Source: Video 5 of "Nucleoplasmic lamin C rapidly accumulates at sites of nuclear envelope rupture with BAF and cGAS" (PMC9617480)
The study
The authors use a laser to rupture the nuclear envelope at one small spot in living cultured mouse cells, and follow nuclear lamins (proteins of the layer lining the inside of the envelope) and other proteins afterwards.

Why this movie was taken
It follows three proteins together in one wild-type mouse embryonic fibroblast, chosen because its cGAS is mainly cytoplasmic. Three greyscale panels show the same field: top left, sfGFP-DARPin-LA6, a probe that binds lamins A and C without telling them apart; top right, cGAS-sfCherry, a DNA sensor; bottom left, Halo-BAF (labelled Halo-Baf), a DNA-binding protein, stained with a far-red Halo dye. Bottom right is empty. The yellow arrowhead marks the laser target. After the first image, a 2 µm spot at the nuclear edge was irradiated at 405 nm for 10 s while imaging continued. Confocal frames are about 10 s apart; the printed clock runs from 0 to about 6 min 10 s. Scale bar 5 µm.

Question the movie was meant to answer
Does the distribution of each of the three labelled proteins change after the laser rupture and, if so, where and when?

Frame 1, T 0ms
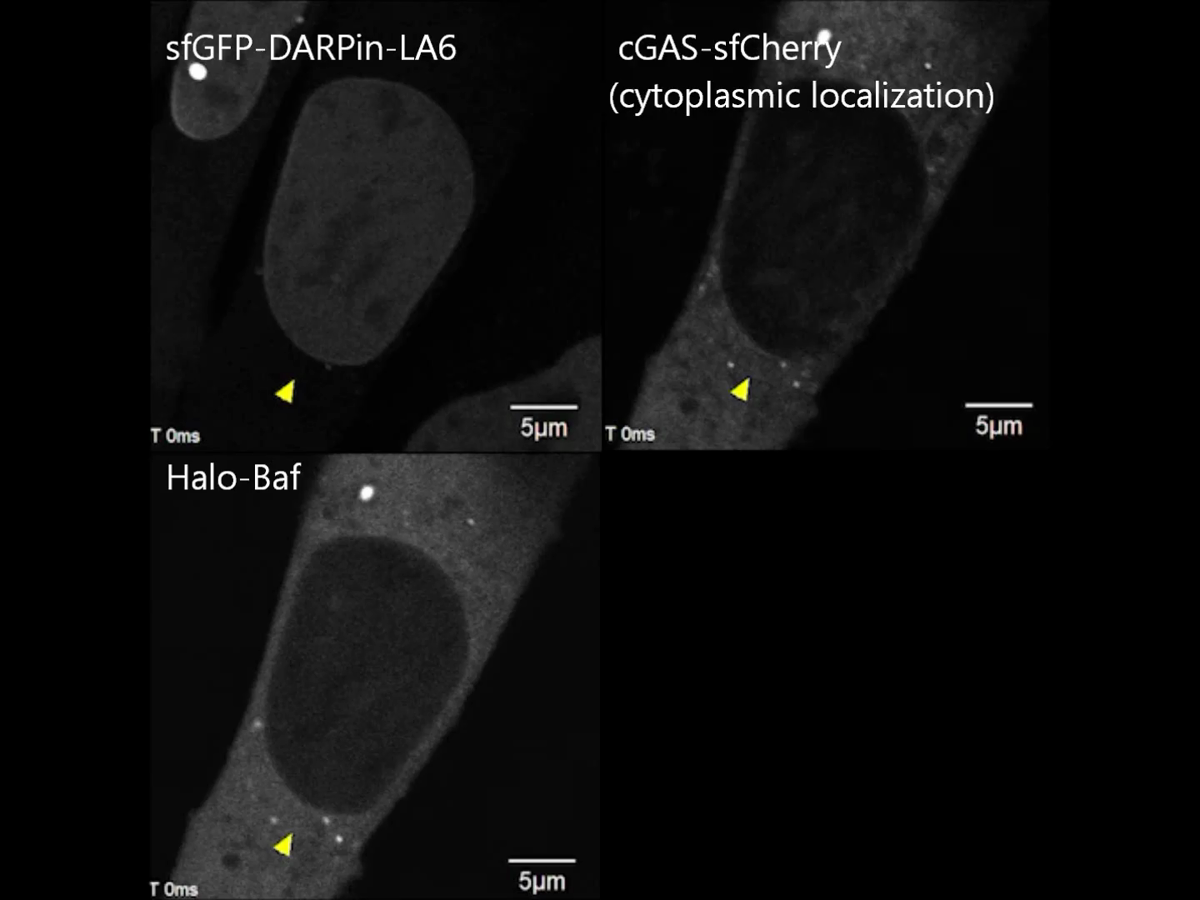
The nucleus of this mouse fibroblast is still sealed, and its envelope is keeping two DNA-binding proteins away from most of the genome. The envelope is a double membrane with nuclear pores, backed by a lamin meshwork. Lamins A and C occur both in that meshwork and as a mobile pool in the nucleoplasm. The DARPin probe, which reports both lamins, fills the nucleus with only a slightly brighter rim and darker patches that are probably nucleoli. Some of the diffuse signal could be unbound probe.

cGAS-sfCherry and Halo-BAF fill the cytoplasm and are weak in the nucleus, with no accumulation on the envelope near the arrowhead, so the barrier looks intact. Several bright cytoplasmic specks appear in both panels; they may be cytosolic DNA bound by both proteins, though autofluorescent vesicles or aggregates are alternatives.

The laser will break this barrier at one spot on the nuclear edge. In other studies, BAF that reaches exposed chromatin crosslinks DNA and recruits membrane and LEM-domain proteins for resealing, while cGAS binds the same DNA as a sensor. The test is whether cytoplasmic BAF and cGAS collect at the break, whether lamins A/C join them, and in what order. This frame is the pre-rupture baseline.

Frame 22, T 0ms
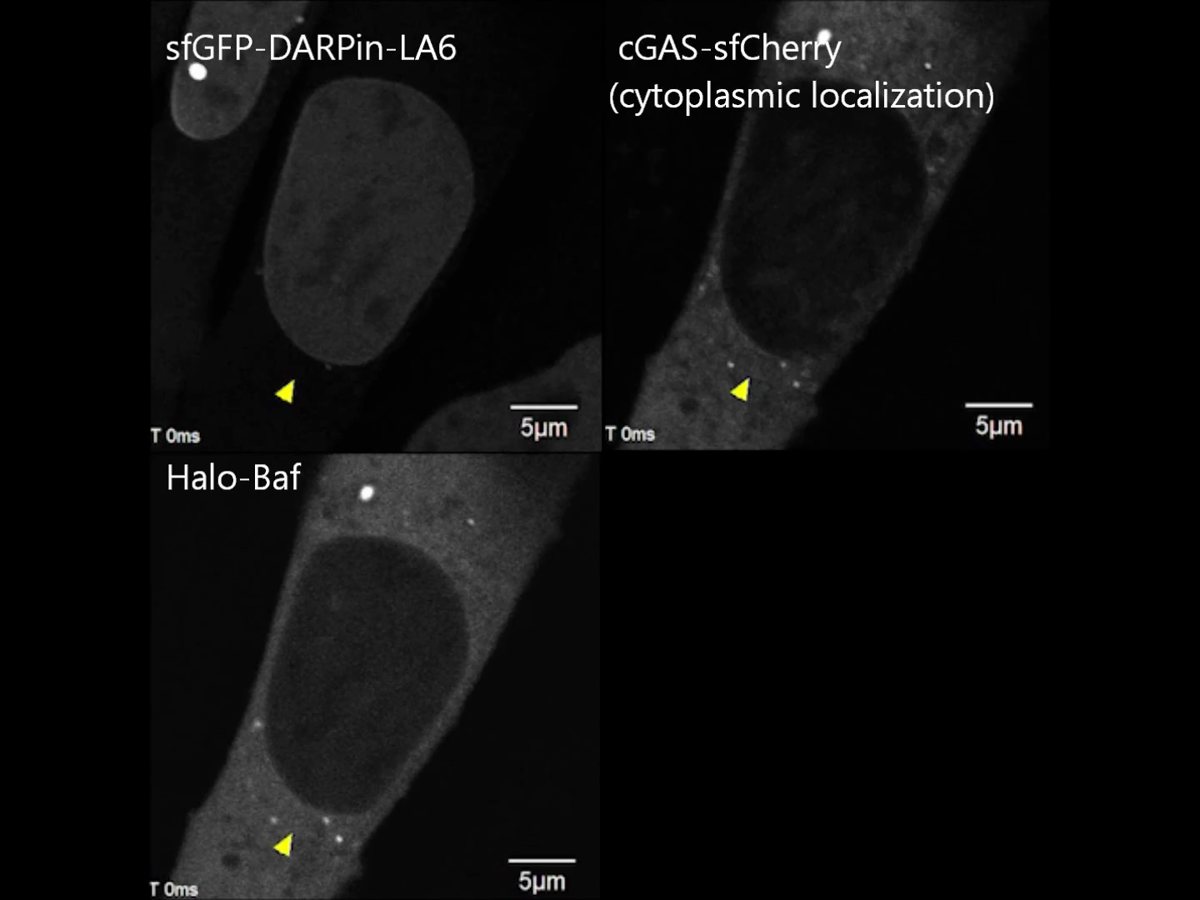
The nucleus is still in its pre-rupture state, and no biological time has passed: the clock still reads 0, and the lamin A/C probe, cGAS and BAF keep exactly the same distributions, down to the individual cytoplasmic specks. This is the first image held on screen, so it adds nothing about how stable the envelope is or whether the specks move.

The baseline therefore rests on a single time point. The spots of cGAS and BAF already lying in the cytoplasm near the target cannot be a response to the laser, and should not be counted later as recruitment. A real response would be new signal on the nuclear edge beside the arrowhead, or cGAS and BAF entering the nucleus, once the clock advances.

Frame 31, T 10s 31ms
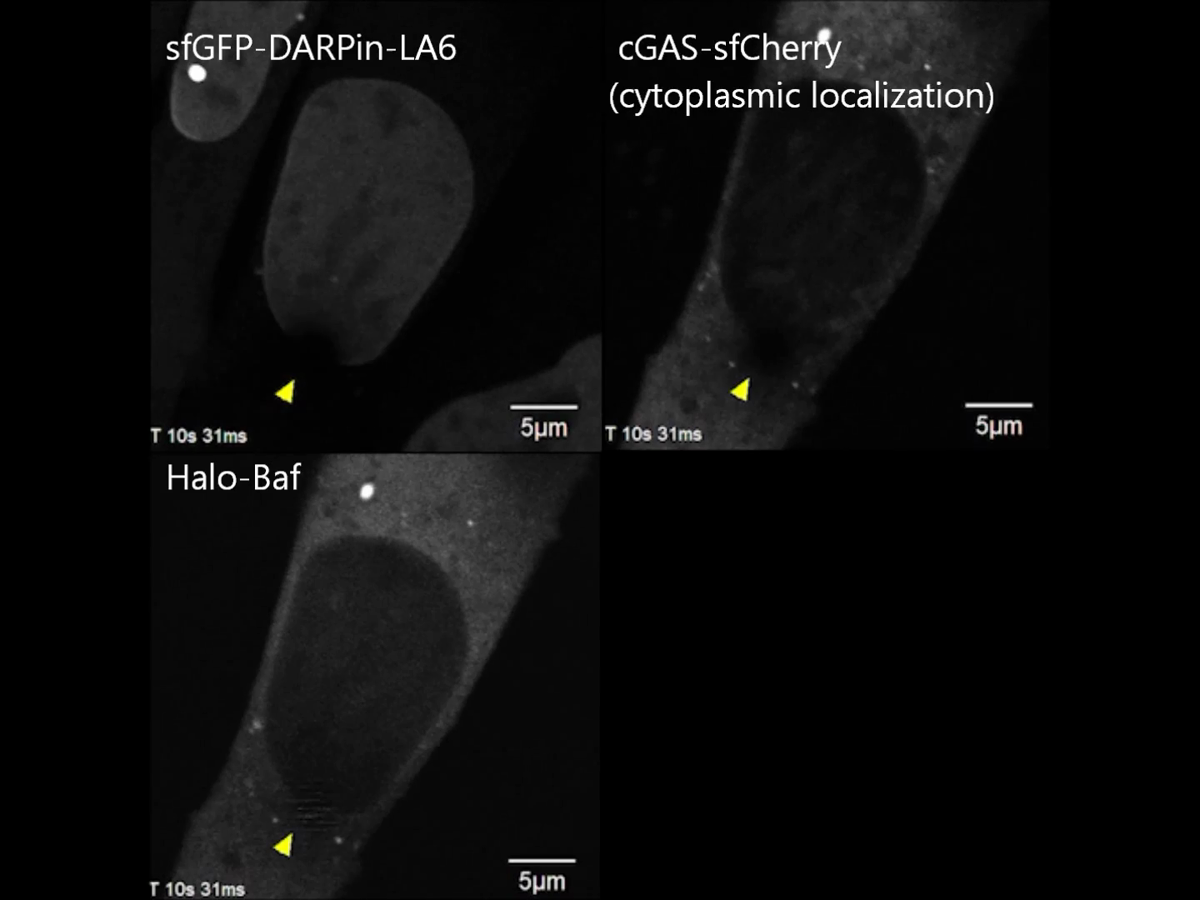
The laser has just hit the nuclear edge, but none of the three proteins has visibly responded yet. All three lose signal around the target: the lamin A/C probe has a dark notch in the rim and adjoining nucleoplasm, and cGAS a dark patch at the same edge. BAF dims more widely through the neighbouring cytoplasm. The simplest explanation is bleaching by the 405 nm light, with BAF's broader loss probably reflecting mobile molecules that crossed the spot and spread. The notch therefore cannot be read as lamins leaving or the lamina being torn, although local damage may lie beneath it.

A speck beside the target has also disappeared, probably bleached. BAF's fine stripes there look like laser interference with scanning, so they are not recruitment.

cGAS and BAF have not visibly flooded the nucleus, nor has lamin probe signal spilled into the cytoplasm. The opening is thus unproven; it may be small, very recent or hidden by bleaching.

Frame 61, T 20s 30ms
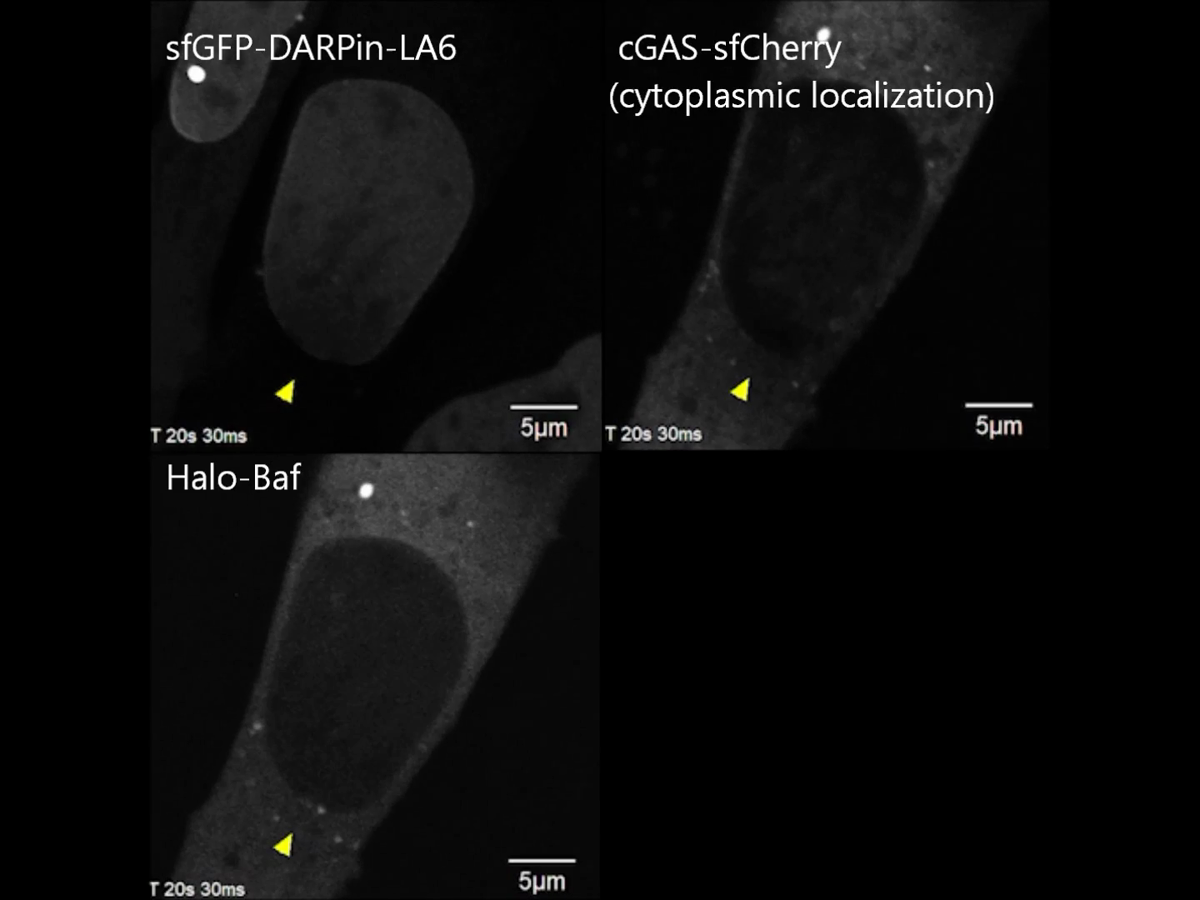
BAF may be starting to gather at the laser site: a small new focus sits on the nuclear edge beside the target, with a fainter trace next to it along the edge. This would fit BAF binding chromatin exposed through a small break. The evidence is one frame, however, and a cytoplasmic speck drifting back or recovering from bleaching could look similar, so the focus must persist or grow to count as recruitment.

cGAS shows no matching focus. Its dark patch has only begun to refill: the cytoplasm beside the edge is still at less than half its starting signal and the adjacent nuclear edge stays dark, so cGAS is either not yet bound there or still depleted by bleaching.

The lamin probe has recovered to about half its starting level in the notch within 10 s, leaving the whole laser-side end of the nucleus dimmer than the far end. This gradient supports bleaching followed by mixing of a mobile nucleoplasmic pool, either lamins A/C or free probe, that is not yet complete. The lamin probe is not enriched at the site, and neither BAF nor cGAS has visibly flooded the nucleus, so any opening is probably small.

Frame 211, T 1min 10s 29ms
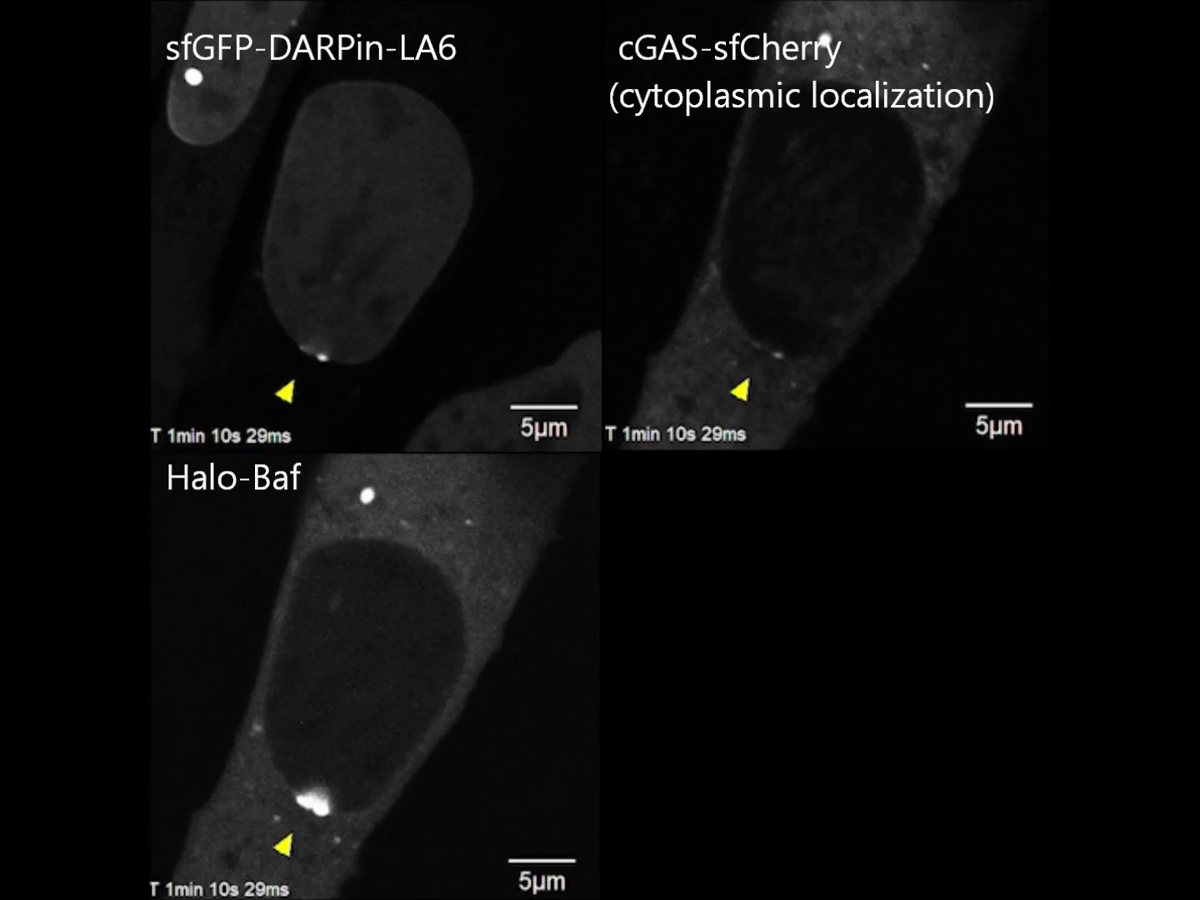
The envelope has opened at the target, and BAF is loading onto what is probably chromatin exposed there. The tentative focus at 20 s was real recruitment: by about 30 s it was a pair of foci, which brightened steadily and have nearly merged into an intense cluster with a haze reaching slightly into the nucleus. The rest of the nucleus stays dark for BAF, so incoming molecules are probably captured at the break before they can spread.

Lamins A/C follow. The probe marks the same edge faintly at about 40 s, clearly by 50 s, and now as a bright point with a fainter neighbour. The mobile nucleoplasmic pool is a likely source, perhaps held by BAF: in human fibroblasts, bleaching that pool before rupture greatly reduces A-type lamin accumulation (PMC8909658). Easier probe access to damaged lamina is an alternative.

cGAS is last and weakest: a small focus first stands out from the cytoplasm at 50 s, is clear by 1 min, and has a second faint neighbour now. It trails the lamin probe by only about one frame. BAF may be outcompeting it for DNA, but bleaching or lower sensitivity could also delay its detection.

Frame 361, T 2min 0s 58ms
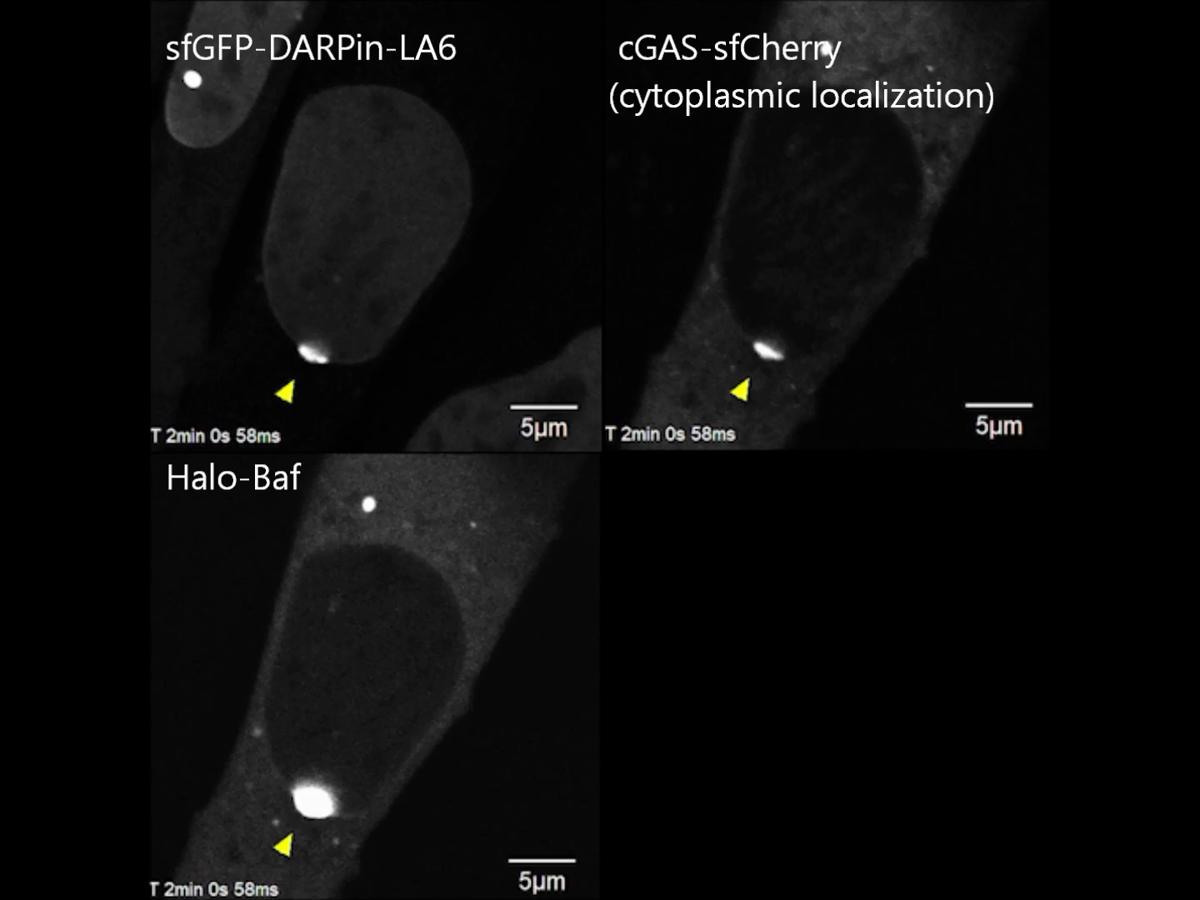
The break is filling in: cytoplasmic cGAS now loads strongly beside BAF, and lamins A/C build up at the same stretch of envelope. BAF's paired foci fuse into one compact mass by about 1 min 30 s, and this mass has since grown by about half in area. Its core looks saturated, so continued binding there could be hidden and its true extent exaggerated.

cGAS is still a pair of small foci at 1 min 20 s, becomes a crescent by 1 min 30 s and is a bright plaque about 2.5 µm long now, tripling in bright area over the last 30 s. This weakens the earlier idea that BAF keeps cGAS off the DNA; competition may at most delay it. Cooperative cGAS assembly on DNA, known from other work, could explain the steep rise.

The lamin probe's points grow more gradually into a continuous plaque, consistent with local recruitment of lamins A/C. All three stay confined to the break, and the nuclear interior remains dark for BAF and cGAS, fitting capture at exposed chromatin. Whether membrane has resealed cannot be told from these markers.

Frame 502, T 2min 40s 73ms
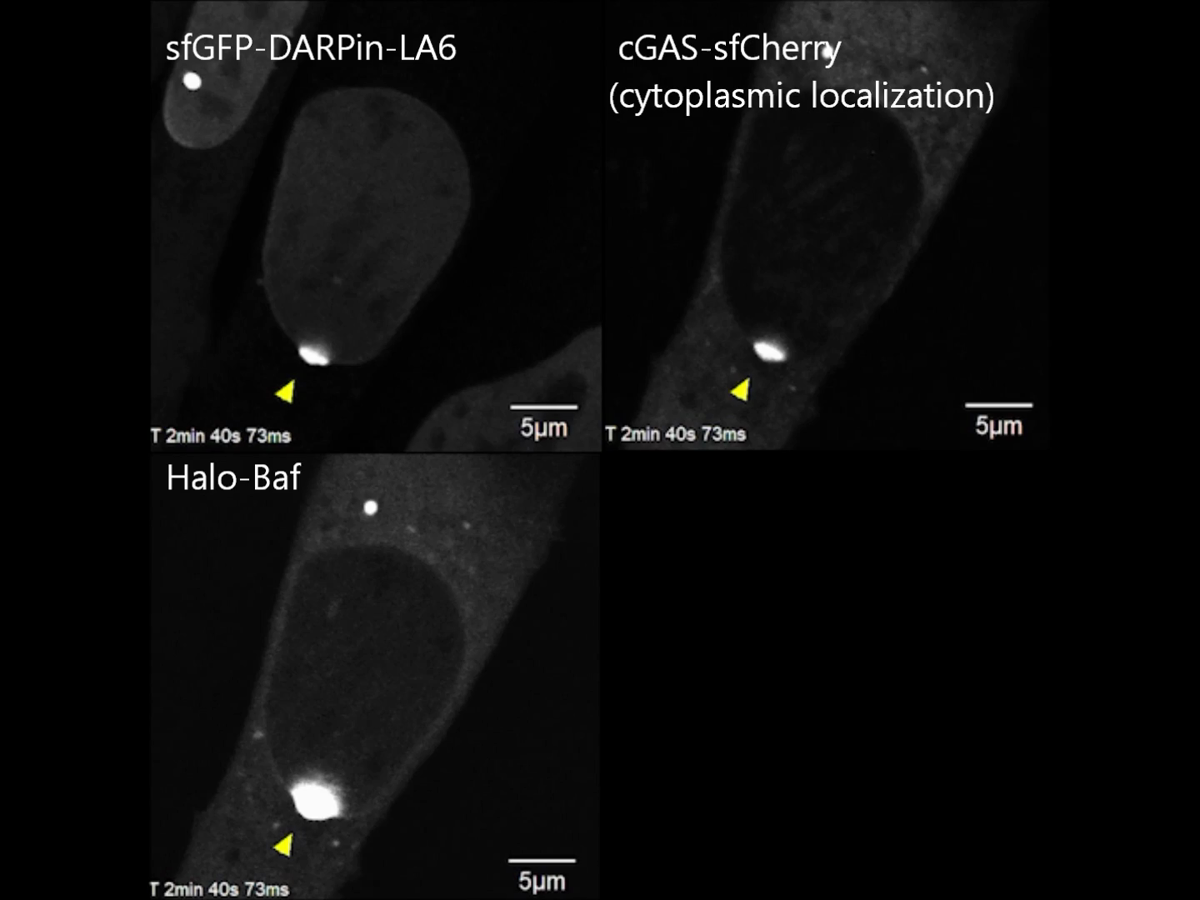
The break is still loading, with cGAS now the fastest. Over these 40 s its plaque grows by about half, from roughly 2 to 3 µm² of bright area, mostly by thickening across the envelope while its length changes little. BAF's mass and the lamin probe's plaque each grow by roughly a quarter to a third. cGAS still finding sites suggests that exposed DNA is far from filled for this protein, although saturated cores may exaggerate all these areas.

BAF's haze spreads a little deeper into the nucleus. Blur from a saturated spot should spread equally on both sides, but the haze lies mainly on the nuclear side, so BAF is probably binding chromatin just behind the break. cGAS has only a much fainter fringe there, and the lamin probe no comparable haze.

Beyond the haze the nucleus remains dark for cGAS. BAF may be starting to rise a few micrometres from the break, too slightly to trust yet. The persistent plaques alone do not show that the membrane has resealed.

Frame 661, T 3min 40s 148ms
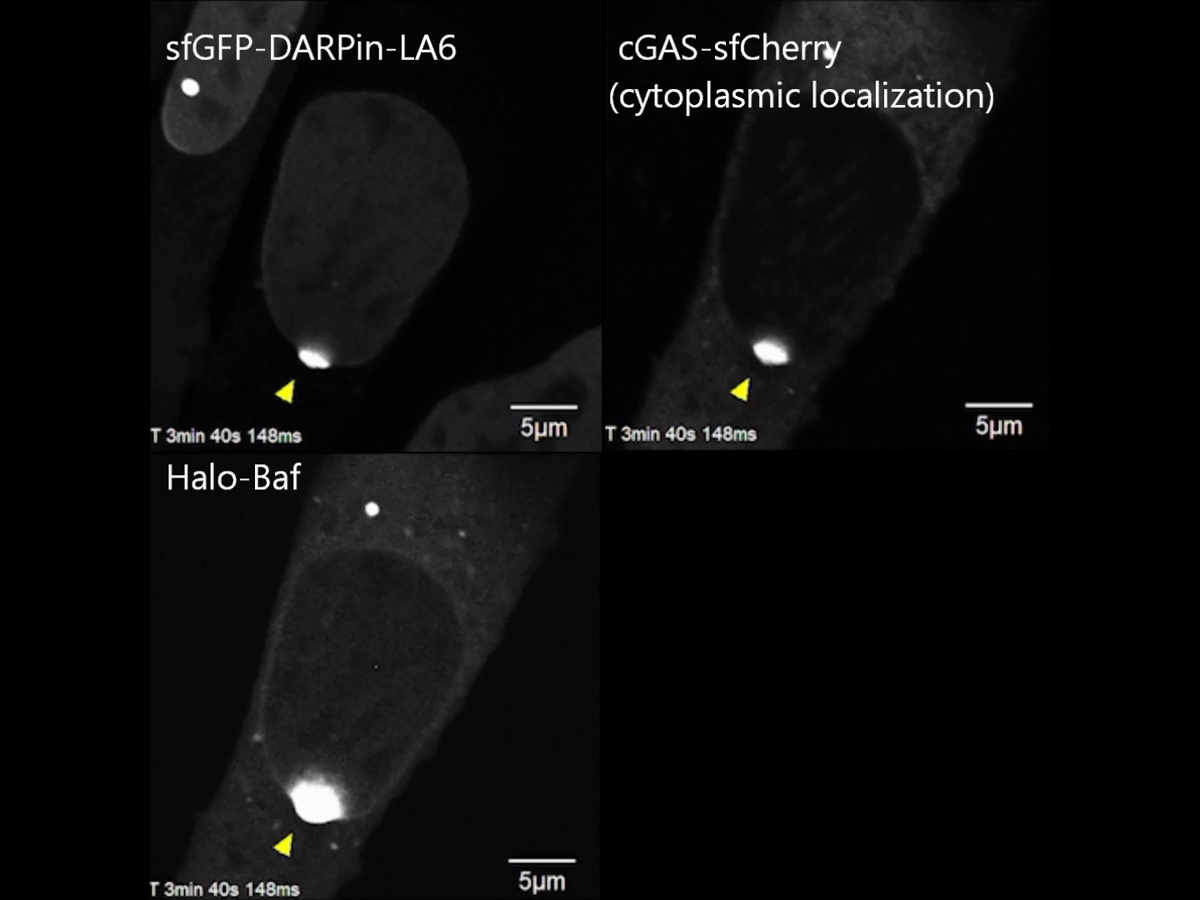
BAF is now spreading from the break into the nucleus. Its faint nucleoplasmic signal, flat until about 2 min 20 s, rises first within several micrometres of the plaque and reaches the far end of the nucleus by about 3 min 40 s, where the gain is a fifth or so. cGAS and the lamin probe do not rise in the nucleoplasm, so brighter imaging cannot explain it. This outward sequence points to the break as the source; in human fibroblasts, cytosolic BAF likewise gathers at a rupture, then slowly leaves the DNA for the envelope and nucleoplasm (PMC8909658). Entry through a still-open gap would look similar.

The three plaques no longer behave alike. Lamins A/C are near plateau, gaining only about a tenth in area over the minute. BAF's mass grows by about a fifth, while cGAS gains roughly 40% and thickens toward the nucleus, so cGAS loading is far from finished.

Cytoplasmic BAF keeps dimming; transfer to the break and nucleus could drain this pool, but repeated imaging could also bleach it. The cell margin beside the nucleus, with a few small bumps already, grows a larger one at about 3 min 20 s, perhaps a bleb or ruffle; a link to laser stress is only a guess.

